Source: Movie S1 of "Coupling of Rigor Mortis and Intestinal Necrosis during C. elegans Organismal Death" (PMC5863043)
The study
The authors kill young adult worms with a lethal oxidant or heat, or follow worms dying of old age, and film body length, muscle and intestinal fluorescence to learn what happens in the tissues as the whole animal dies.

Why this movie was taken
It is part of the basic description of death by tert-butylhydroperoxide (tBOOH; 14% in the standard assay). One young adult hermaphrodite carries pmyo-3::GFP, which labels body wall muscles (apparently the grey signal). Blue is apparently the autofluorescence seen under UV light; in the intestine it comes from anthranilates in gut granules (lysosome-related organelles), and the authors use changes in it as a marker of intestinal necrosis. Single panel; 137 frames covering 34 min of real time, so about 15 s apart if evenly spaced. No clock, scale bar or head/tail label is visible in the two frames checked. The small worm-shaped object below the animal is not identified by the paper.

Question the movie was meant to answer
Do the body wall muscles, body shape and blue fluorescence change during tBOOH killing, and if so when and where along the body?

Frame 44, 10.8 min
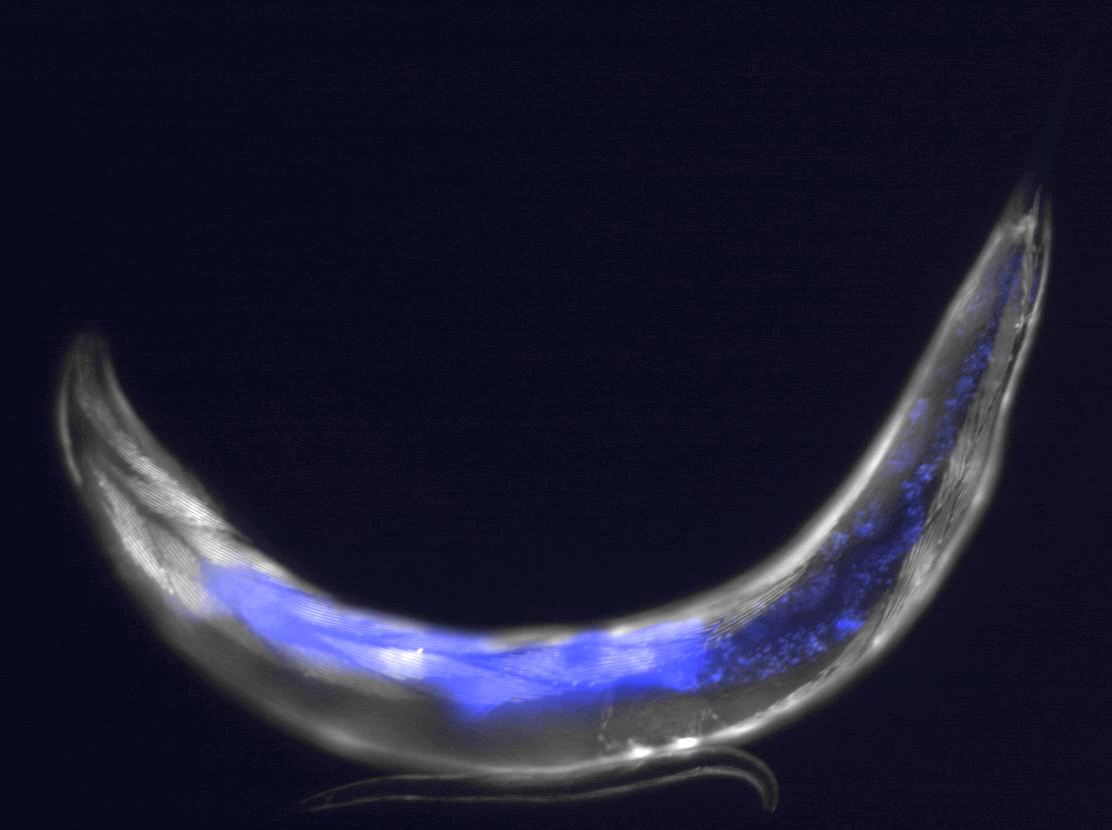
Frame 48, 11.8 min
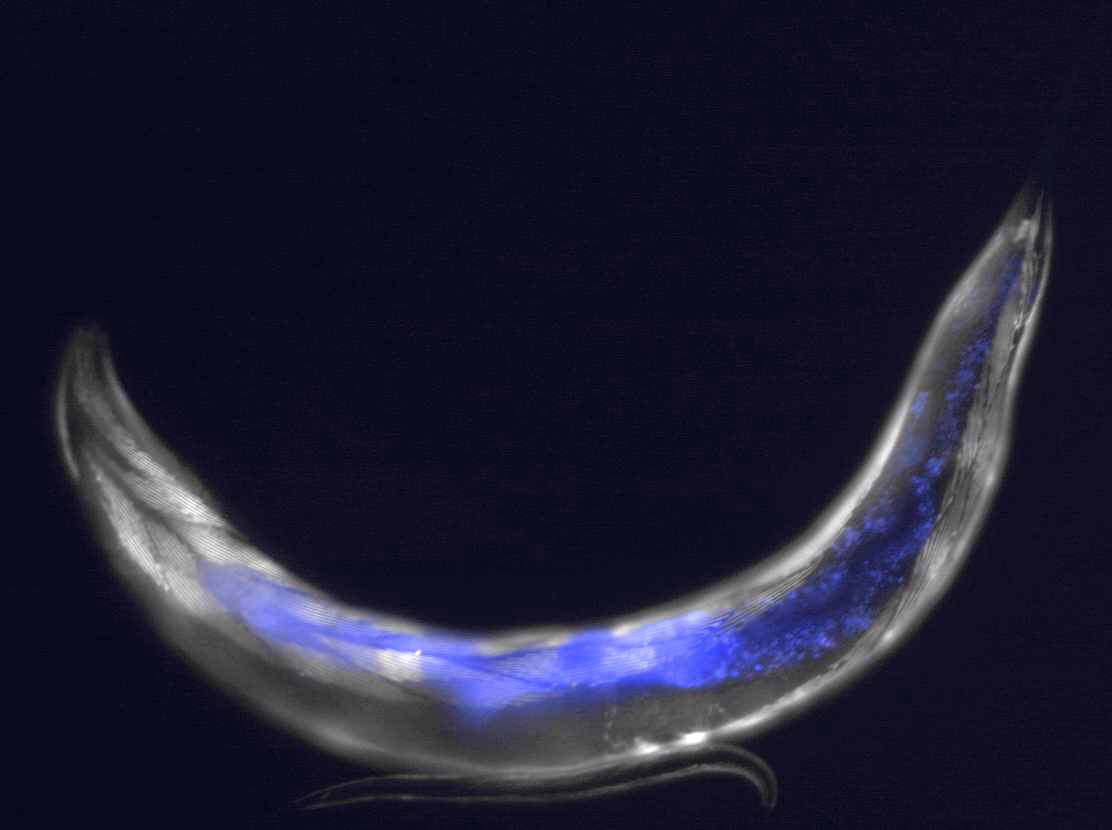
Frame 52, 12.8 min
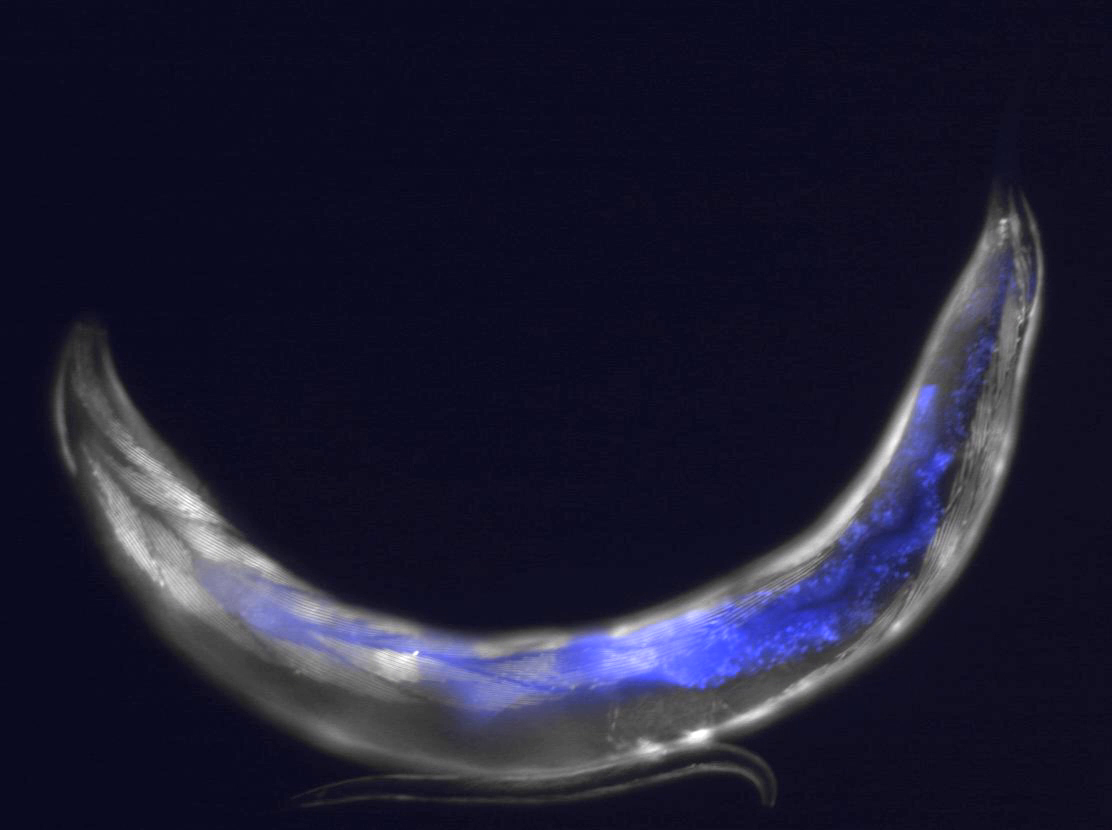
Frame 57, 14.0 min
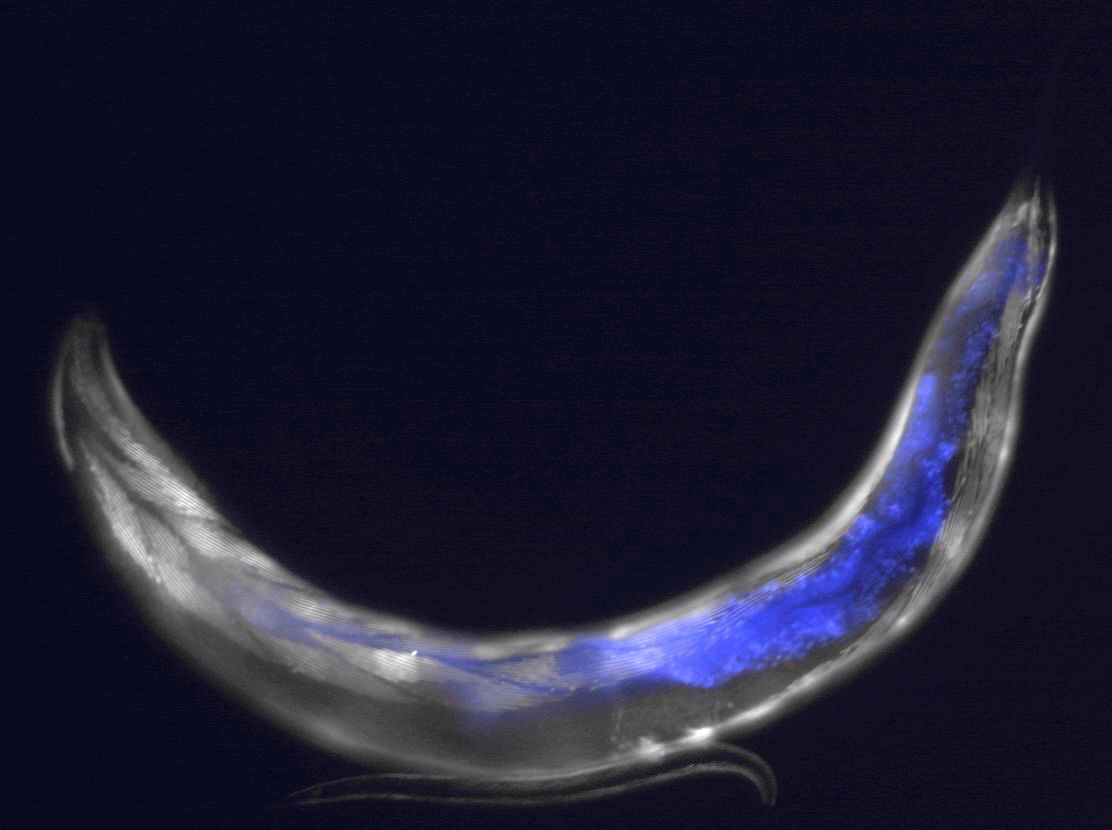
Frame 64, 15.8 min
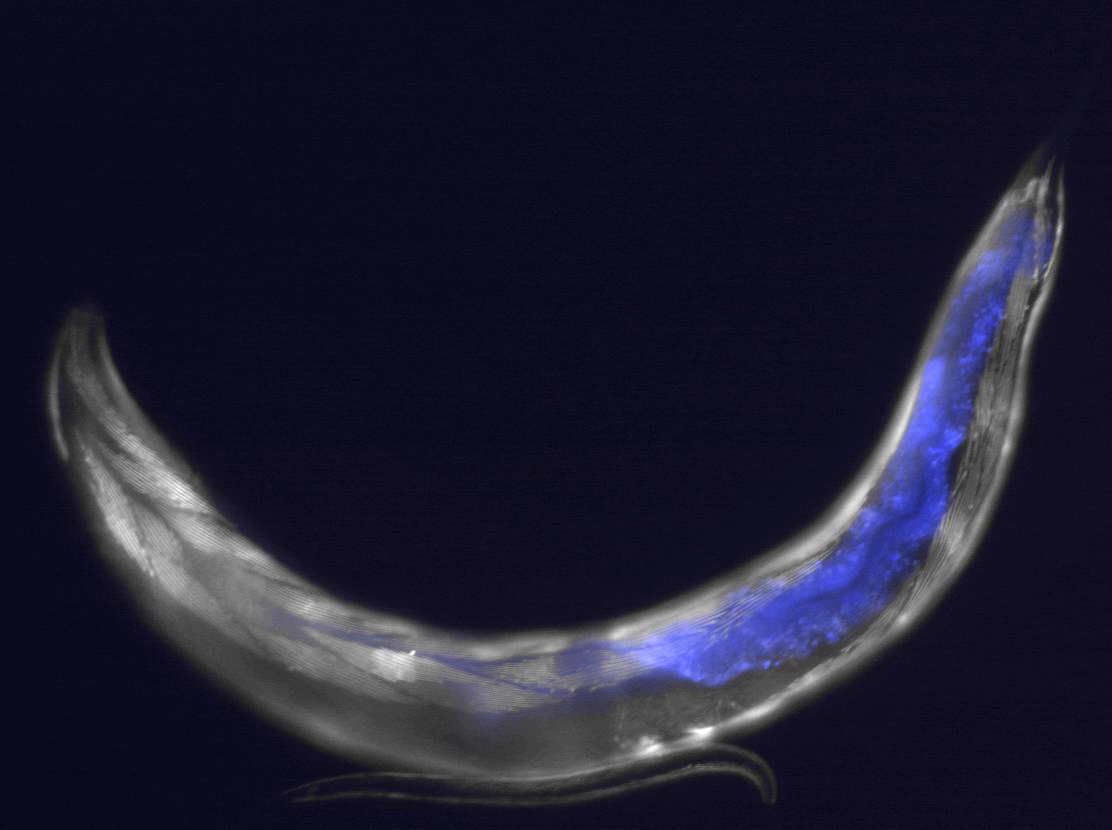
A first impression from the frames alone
The necrotic front stalls, then a compartment near the tail lights up before the gap is filled. The sharp rear edge of the glow stays nearly fixed to the tissue dorsal to the vulva for about three minutes. From about 12.5 min a small dorsal compartment near the tail brightens up to its own sharp rear edge while much of the intestine between still shows separate granules. Strict neighbour-to-neighbour relay does not predict this. Cell-specific thresholds, a subthreshold calcium signal passing ahead, or a separate start near the tail could. A second mid-body focus has been reported in dying adults in earlier work, but a late compartment this close to the tail may differ.

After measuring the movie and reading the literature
Dying worm gut lights up in blocks
In one worm killed with an oxidant, the blue glow of gut death creeps slowly above the vulva and then a long rear stretch begins to brighten almost together, so the bright patch near the tail cannot be shown to have lit before the gut in front of it.

The order claimed by the first reader could not be established, and the tests that would settle it (cell outlines, confocal depth, gut calcium) are not possible on this file. What follows is one worm, plus one measured worm in Movie S4.

The blue glow marks intestinal necrosis. Tracking tissue by optical flow, I found the pause above the vulva to be a creep that had begun by frame 31: about 3.5 px per frame to frame 41 and 5 px per frame to frame 48, then a jump at frame 49, or 48 at a lower threshold. The next block was already brightening ahead of it.

The dorsal compartment near the tail is real and has a sharp rear edge. Its lead is small. Three of four compartment patches precede every gap patch at 25% of their rise, two of four at 50%, none at 75%. Raw brightness at frame 52 favours the first reader (94 at the tip, 62 and 69 in the gap). But the dorsal lane reaches half-rise within one frame from 240 to 420 px, and the mid lane starts together (20% at 48.1-49.3) and then grades from front to back. Traces are stepped, which I take for video colour coding, though my test did not prove it. A lead of about one frame is below the limit I trust.

I read this as stepped front-to-back necrosis with unequal delays. That the steps are cells is inferred, and no mechanism was tested. Steady grey makes tilt unlikely as sole cause, but blue focus is untested.

One event does run against strict order: three of three hind-end patches brighten before three of three patches in front, by about 2-4 frames at half-rise. Two local flares also come early. In the Movie S4 worm the far end leads its neighbour at 25% but ties at 50%; the rest is in order. Movie S3 shows uneven mid-gut filling and no tail. So strict relay is not excluded for gap and compartment, and is doubtful at the hind end.

The paper's Fig 1A already plots the glow as separate patches, and Fig 3B counts complex waves in a few percent of killed young adults. PMC3720247 describes a secondary mid-body focus and INX-16-dependent spread. Supplementary figure images were not viewed. What remains new is at most a 30-60 s timing difference in one worm. Low interest.

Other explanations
(a) Compartment starts slightly early or separately: about 18%. For: early lead, raw brightness, flare at 400-415 px at frame 50. Against: lead about 1 frame, reversed in 4 of 4 patches at 75%; gap also rising by frame 49.
(b) Tilt or focus as sole cause: about 7%. For: tail moves in frames 46-54, single focal plane. Against: steady grey, brightness rising to frames 60-62. Blue focus and other depths untested.
(c) Colour coding made the abrupt steps at frames 49 and 52: plausible, unproven, can coexist with any of these; it cannot explain the sustained rise.
(d) Calcium or ATP signal ahead of the glow: cannot be tested here; no sensor. Fig 4D shows muscle calcium preceding the glow, in other worms.
(e) Strict neighbour relay throughout: not excluded for gap and compartment, but it does not fit the hind end unless movement, focus or spread of released dye produced that.

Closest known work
PMC3720247 (opened, passages; figures not viewed): same glow, front-to-back INX-16-dependent spread with calcium, and a secondary mid-body focus in a proportion of animals (Fig S3 legend, hot wire). Glow started at the tail did not spread forward. Differs: focus in mid-body, no sub-region timing. PMC5863043 (source, opened, passages): AP+PA and mid-body complex waves, patchy kymograph. PMC3735983 (opening only): gut granule review. Left as new: at most the timing of the hind end in one worm.

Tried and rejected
A cv2 script failed. The unbroken-glow front measure was not used after frame 49: at threshold 90 it jumps from 239 to 420 px (frames 57-58) when dim tissue fills. Ventral onsets beyond 360 px rejected: mostly too little signal. Frozen-block coding test found nothing outside a repeated frame and had only that frame as a positive case. Movie S4 was measured in one worm by column maximum without tissue tracking. Flow accuracy was checked by eye only. No calls remain to measure the other three worms or open the supplementary figures.

